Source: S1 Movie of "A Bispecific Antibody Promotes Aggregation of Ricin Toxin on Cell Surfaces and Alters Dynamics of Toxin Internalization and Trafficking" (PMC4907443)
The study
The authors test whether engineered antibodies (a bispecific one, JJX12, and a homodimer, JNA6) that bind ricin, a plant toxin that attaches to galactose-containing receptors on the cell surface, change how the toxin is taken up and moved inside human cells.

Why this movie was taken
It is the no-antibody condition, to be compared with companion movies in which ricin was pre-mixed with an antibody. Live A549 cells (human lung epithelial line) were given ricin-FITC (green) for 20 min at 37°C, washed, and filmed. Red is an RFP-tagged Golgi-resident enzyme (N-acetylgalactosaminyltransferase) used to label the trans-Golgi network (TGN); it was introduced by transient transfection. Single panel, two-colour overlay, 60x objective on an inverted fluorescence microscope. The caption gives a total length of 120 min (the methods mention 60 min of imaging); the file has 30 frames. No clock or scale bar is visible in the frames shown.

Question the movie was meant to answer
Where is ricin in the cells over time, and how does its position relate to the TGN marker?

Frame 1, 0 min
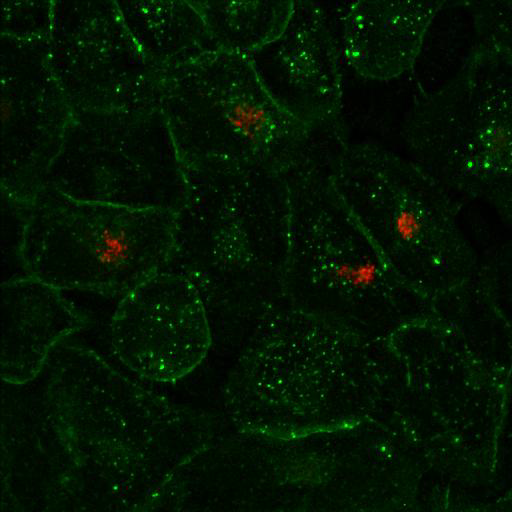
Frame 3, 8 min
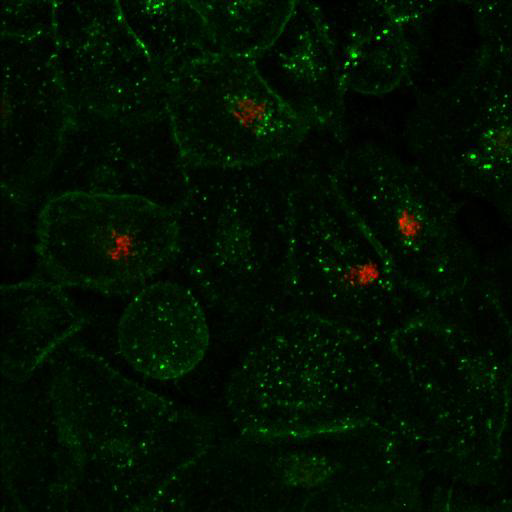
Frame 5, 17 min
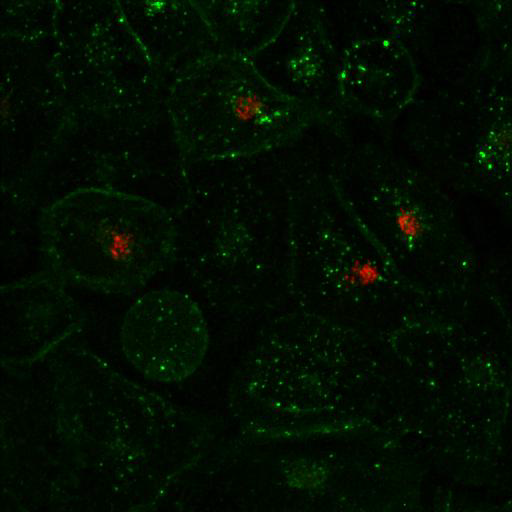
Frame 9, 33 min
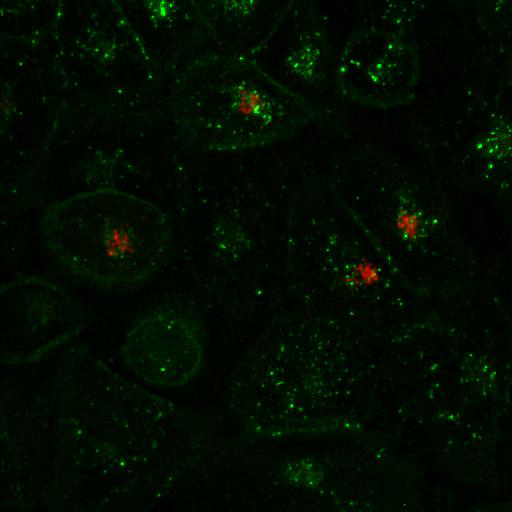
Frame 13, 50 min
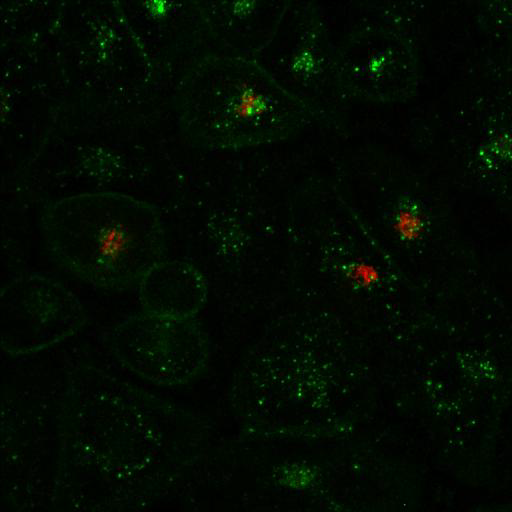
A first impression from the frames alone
The ricin pool crosses the Golgi region, starting on one flank and ending on the opposite one. Seen: ricin puncta crowd mainly one flank of the Golgi (toward the open gap) from 0 to about 37 min. They are interleaved with and centred on it at about 54-66 min, and from about 83 min the dense cluster lies increasingly on the opposite flank, leaving enzyme patches exposed on the original side. The notes describe approach, mixing and offset separately, but together they form one side-to-side passage. Inference: ricin may move sequentially through compartments on different sides of the Golgi, the centrosome and its endosomes may move relative to the ribbon, or the whole juxtanuclear complex may rotate as the cell retracts. If this is passage through the Golgi region, a snapshot of peak overlap at about 60 min would be misread as stable TGN residence.

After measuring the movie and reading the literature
Ricin swings across the Golgi in one cell
In one of four labelled cells, the bright cloud of ricin begins beside the Golgi, slides through it and ends over its other half, while that cell shrinks, rounds and gathers the ricin at its centre.

What cannot be tested comes first: this file has no depth information and no centrosome, endosome or nuclear label, so the cause of the movement and the compartment holding ricin remain open. What can be tested is the movement itself.

Ricin enters by endocytosis and part of it travels to the Golgi, so rising overlap with a Golgi enzyme is expected. In the uppermost labelled cell, ricin does more: it crowds one side of the Golgi, mixes with it, then lies over the other side. The horizontal offset goes from about +7 to -3 px with little vertical change, and the brightest peak from +23 px through 0 to -7 px. Changes of threshold, window and crosstalk correction leave the late offset intact. A constant channel offset is excluded because cells disagree in the same frames, although a small shared drift may contribute.

The result is narrow. Only 1 of 4 labelled cells crosses; one starts centred and separates late, one drifts to the centre, one is erratic. None of three other movies shows a clear crossing, and with JJX12 the ricin of two cells stays on one flank. Ricin also starts outside the enzyme area but ends within it: about three quarters of local ricin remains over bright enzyme from 54 min on. Exit from the Golgi is not shown.

The Golgi's texture does not turn in the image plane, while a simulated 30-degree turn is recovered. The cell does lose almost half its outlined area. Relative to the hand-drawn outline, the enzyme moves from 16 to 6 px off centre and the brightest ricin from 31 to 0 px. My preferred reading, at about even odds, is that an endosomal ricin pool gathers at the cell centre while the Golgi shifts less. Against it, cells in S3 and S4 also round without a crossing, so rounding alone is not enough, and late outlines of two S1 neighbours could not be traced. Ordered transit and an out-of-plane roll remain possible.

The source paper plots only mean overlap at 20, 40 and 60 min and draws ricin ending at the TGN. Nothing in its text addresses sides or rounding. Published layouts, with recycling endosomes near the centrosome or within a Golgi ring, make close apposition ordinary. What is left as new is one cell's reversal of side; the warning about a 60 min snapshot is fair, but sequential transit is unproven.

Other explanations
1. Ordered passage through different compartments (flank endosomes, TGN, then another pool): about 20%. For: the peak moves almost continuously; the late shift occurs at nearly constant signal (50,455 at fr 19, 51,521 at fr 30). Against: share over bright enzyme stays near 0.76; 0 of 3 neighbours repeat it. Compartment test not possible here.
2. Out-of-plane roll of a fixed ricin-Golgi complex: about 20%. For: offset length passes through about 0.5 px then reverses; the cell rounds. Against: ricin starts outside the enzyme and ends inside its span, and overlap rises greatly. The z test cannot be run.
3. In-plane rotation: about 1%. Golgi texture turns a net 3 deg over 29 steps (30 deg control recovered) while the offset flips by about 150-180 deg.
4. Channel drift, focus or codec artefact: about 4%. Cells disagree in the same frames, but three of four (A, C, D) end with x lower than they began and B is also lower, so a small time-dependent shift may add to the 10 px swing.
5. Uneven fading or loss of enzyme exaggerating the late offset: about 5% as main cause, possible contributor. Red more than halves; yet ricin also moves relative to the outline.

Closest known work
Nearest opened: PMC4907443 (source): the same movie, rising ricin-TGN overlap. Left as new: only the reversal of side after about 60-80 min, in 1 of 4 cells.
PMC4779987 (opened): same group, Vero cells, ricin with EEA1, Rab7, LAMP1, Golgin97; toxin-antibody vesicles around the nucleus by 90 min. Fixed time points, no sidedness.
PMC3704519 (opened): cholera toxin B passes from recycling endosomes to the Golgi; in COS-1 recycling endosomes lie inside a Golgi ring. Explains how an endosomal pool may look centred on the Golgi; no ricin measurement seen in the passages returned, no reversal.
PMC11853475 (opened passages): recycling compartment around the centrosome in the non-compact Golgi zone; static layout.
PMC9988951, PMC6713163: seen only as search results.
No search result describes a toxin pool switching sides of the Golgi; the search covers openly licensed titles and abstracts only.

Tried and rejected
In-plane rotation: rejected with a 30 deg control. Constant channel shift: rejected by four-cell comparison. Codec crosstalk: measured and subtracted. Two fixed pools trading intensity: disfavoured by the peak track. True exit from the Golgi: not supported, overlap share stays high. Automatic outline of A overstated early distances; replaced by a hand outline with the tip. Rounding as a sufficient cause: not supported by S3 and S4 cells. Outlining C and D: failed late. Window centroids in D and early B are unstable. Unlabelled-cell compaction numbers in a check were discarded for poor window placement. Vesicle tracking was not attempted at about 4 min per frame.

